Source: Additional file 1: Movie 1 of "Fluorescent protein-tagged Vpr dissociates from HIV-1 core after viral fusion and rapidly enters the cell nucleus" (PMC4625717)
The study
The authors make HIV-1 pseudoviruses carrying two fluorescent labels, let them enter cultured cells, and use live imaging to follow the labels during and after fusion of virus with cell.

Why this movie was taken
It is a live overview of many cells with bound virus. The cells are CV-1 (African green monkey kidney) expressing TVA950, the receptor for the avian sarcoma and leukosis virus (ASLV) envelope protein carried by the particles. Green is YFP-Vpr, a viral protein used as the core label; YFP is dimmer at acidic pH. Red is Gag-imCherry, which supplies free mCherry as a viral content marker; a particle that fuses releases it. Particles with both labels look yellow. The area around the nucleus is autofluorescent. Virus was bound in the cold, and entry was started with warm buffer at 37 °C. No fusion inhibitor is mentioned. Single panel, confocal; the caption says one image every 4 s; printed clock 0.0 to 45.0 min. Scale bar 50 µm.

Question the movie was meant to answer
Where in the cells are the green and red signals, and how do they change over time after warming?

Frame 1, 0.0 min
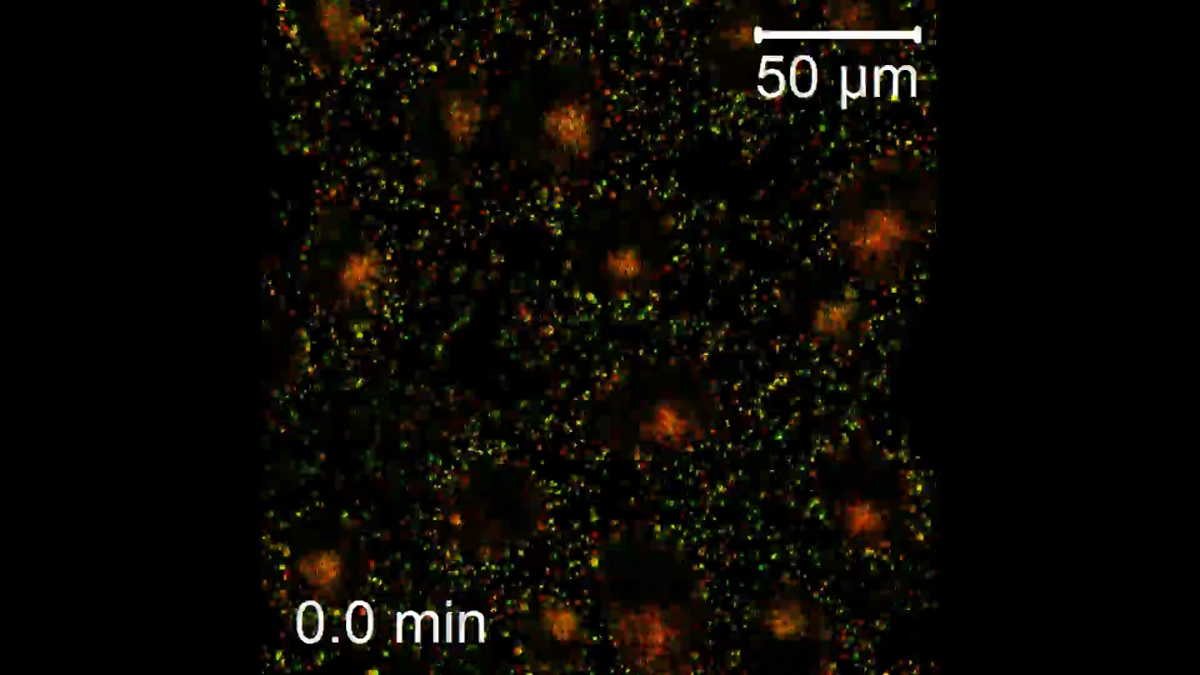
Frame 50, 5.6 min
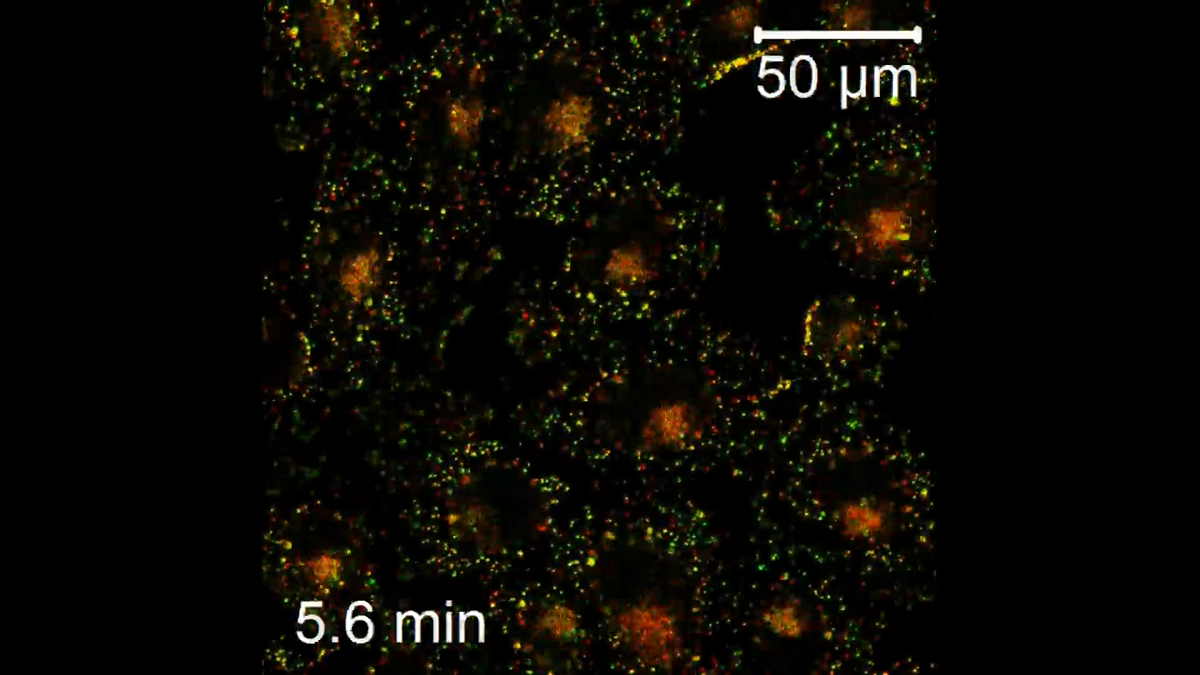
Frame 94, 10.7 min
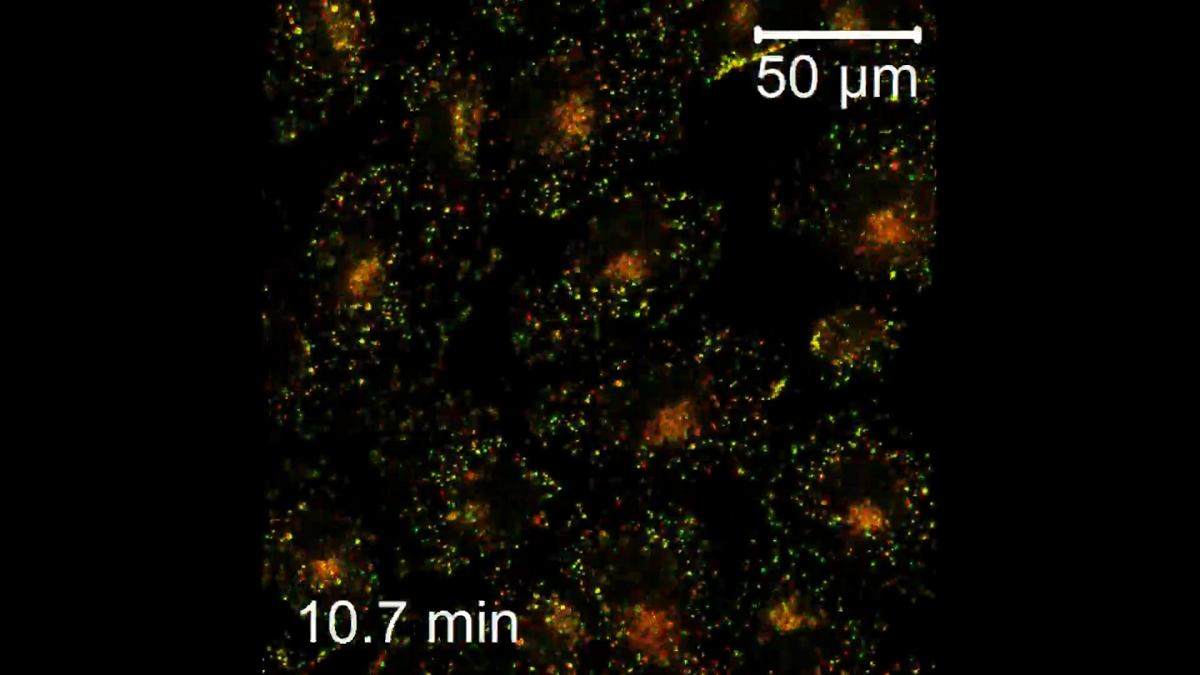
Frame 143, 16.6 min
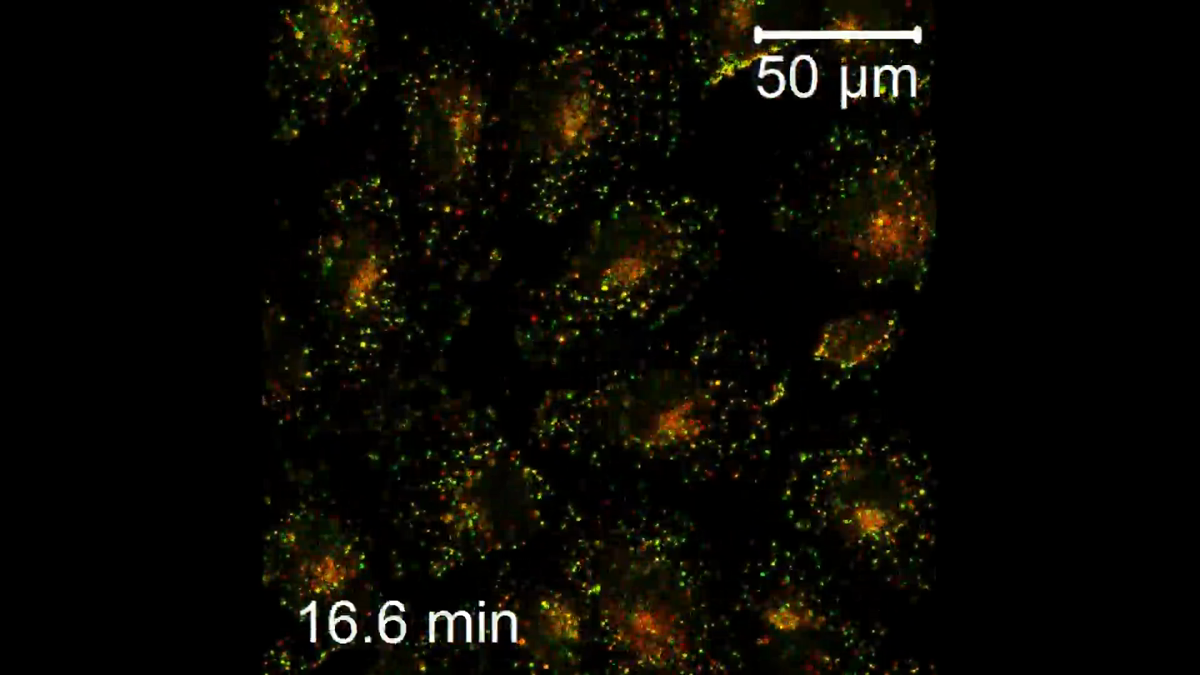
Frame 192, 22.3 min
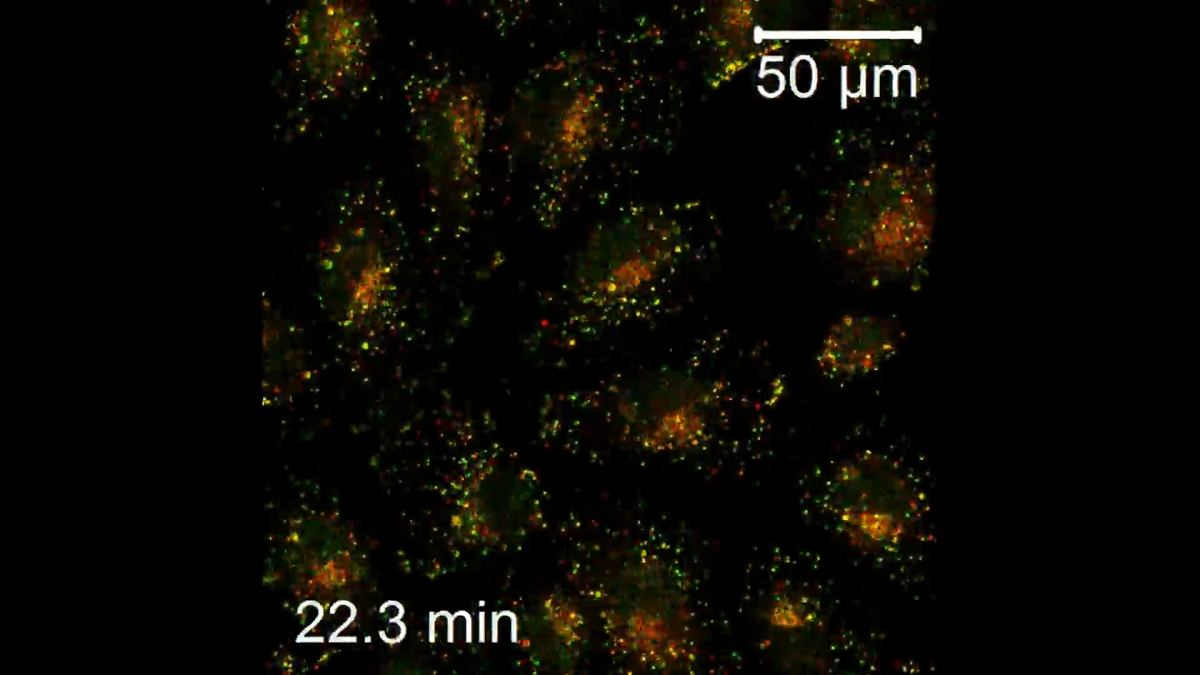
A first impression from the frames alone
A cluster of virus at one cell tip keeps both labels for the whole 45 min and could serve as an internal bleaching reference. Seen: a short streak of dual-labelled puncta is already there at 0 min, condenses by about 10 min as the cell retracts, and is still a compact dual-labelled cluster at 45.0 min, while many peripheral particles around it are lost. Inference: this virus probably stays on a retracted tip or adhesion remnant, where uptake, acidification and fusion are blocked or slow. If so, receptor-bound particles differ by surface site in whether they can enter. Because the cluster is imaged as often as the rest, its lasting YFP and mCherry also argue against bleaching as the main cause of label loss elsewhere. Crowding could hide partial loss, and exchange of particles cannot be excluded.

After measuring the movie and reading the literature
One virus clump at a cell tip persists
One clump of double-labelled virus at a retracting cell tip kept nearly all its signal in both colours for 45 minutes while 18 of 20 other edge patches dropped below 80% in at least one colour; why it stayed is untested.

What cannot be tested comes first: the movie has no surface quench, endosome, actin or adhesion label, and the other two movies are not time series. Whether this virus is outside the cell, and why it stays, is therefore open.

What is seen is one cluster in one movie. A streak of dual-labelled virus at the tip of one cell travels about 6 µm inward as the tip retracts and becomes compact. Its integrated mCherry and YFP end at 1.03 and 1.02 of the start. Tighter masks show small losses, up to about 15% in both colours, and the early streak rearranges, with some puncta leaving. Hence "keeps both labels" is right, "unchanged" is slightly too strong.

Is it unusual? In amount, yes. Of 20 other patches that begin and end more than 10 µm from a nucleus, 2 keep at least 80% of both colours, and 18 do not. My first comparison missed this because it contained the cluster itself and patches that gain signal by gathering near nuclei; over all 89 other patches, 19 end as high. Two biases favour the cluster: it was chosen because it lasted, and a compact object cannot spread out of its tracking ellipse. In colour, it is ordinary: the 164 puncta left beyond 10 µm have YFP/mCherry near 1.0, against 0.71 near the nucleus, where autofluorescence adds red.

Does an edge protect virus? Of three bright edge streaks, only this one lasted. The two others lost more than half their peak mCherry and their colour ratio fell from about 0.9 to 0.4-0.5 after local background removal. Fig. 4a likewise shows edge streaks at 0 min that are not evident at 45 min. The reader's suggestion that surface sites differ in entry is thus possible but rests on a single case.

The bleaching inference is reasonable and already made in the paper, which states that non-fusing particles barely change and plots one for 45 min. Only about 21% of particles fuse in CV-1 cells. The nearest paper I opened, PMC3024281, found nearly 90% of virus acidified within 15 min in TVA950 cells, so some late neutral virus is expected. What remains new is one cluster at one tip.

Judgement: observation confirmed; bleaching point supported but redundant; uptake block untested. Surface quenching with an actin marker, scored over many tips, would decide it.

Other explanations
1. Virus in pH-neutral peripheral vesicles (about 15%). For: YFP kept. Against: no vesicle-like inward run. Not excluded.
2. An aggregate or a multi-particle clump that is hard to take up (about 10%). For: brightest peripheral dual spots at the end. Against: starts as several separate puncta in a line.
3. Site-specific block of uptake at this tip, by actin, adhesion or tension (about 10%). For: 18 of 20 other peripheral patches lose more. Against: n = 1; 2 of 3 edge streaks lose signal; nearby patch kept about 0.76; no probe.
Not exclusive with these: condensation and exchange may hide partial loss. The tight mask falls about 15% and the ellipse collects nearby puncta, while spreading patches lose puncta out of their ellipse, which favours a compact cluster in the comparison.
Bleaching, drift or focus as the cause of the contrast (<5%): field shifts <1 µm over 40 frames; but no axial check was possible, so some loss elsewhere may be puncta leaving the focal plane.

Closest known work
PMC3024281 (opened), nearest: same group, CV-1 cells with TVA950; nearly 90% acidified within 15 min, leaving a slower minority. Differs: no mapping to cell tips in the passages read. What is left as new is one cluster at one tip.
PMC4625717 (source, opened): flat two-colour signal of a non-fusing particle used as the bleaching control; location not discussed.
PMC4065388 (opened): some particles fail to co-traffic with endosomes, attributed to delayed uptake or dim markers; no location.
PMC2518865 (opened): HPV-16 moving inward outside filopodia and retraction fibres; different virus, no long retention with two labels.
PMC2731173 (opened): clathrin pits versus long-lived plaques at adherent surfaces; possible basis only.
PMC4749635 (search result only): extra-viral pH sensor for surface-attached particles.

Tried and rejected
My earlier statement that the cluster is not unusual (20 of 90) was wrong in two ways: the 90 included the cluster, and patches gathering at nuclei inflated it; corrected in a check. Clipping and stage drift as causes rejected. A general claim that edge virus persists rejected (1 of 3). Single-punctum linking kept only 7.5-16% to the end and 2 of 4-6 spots inside the visibly lasting cluster, so it failed its positive control and was not used. Constant brightness of surviving spots is survivor-biased and is not used as proof against bleaching.

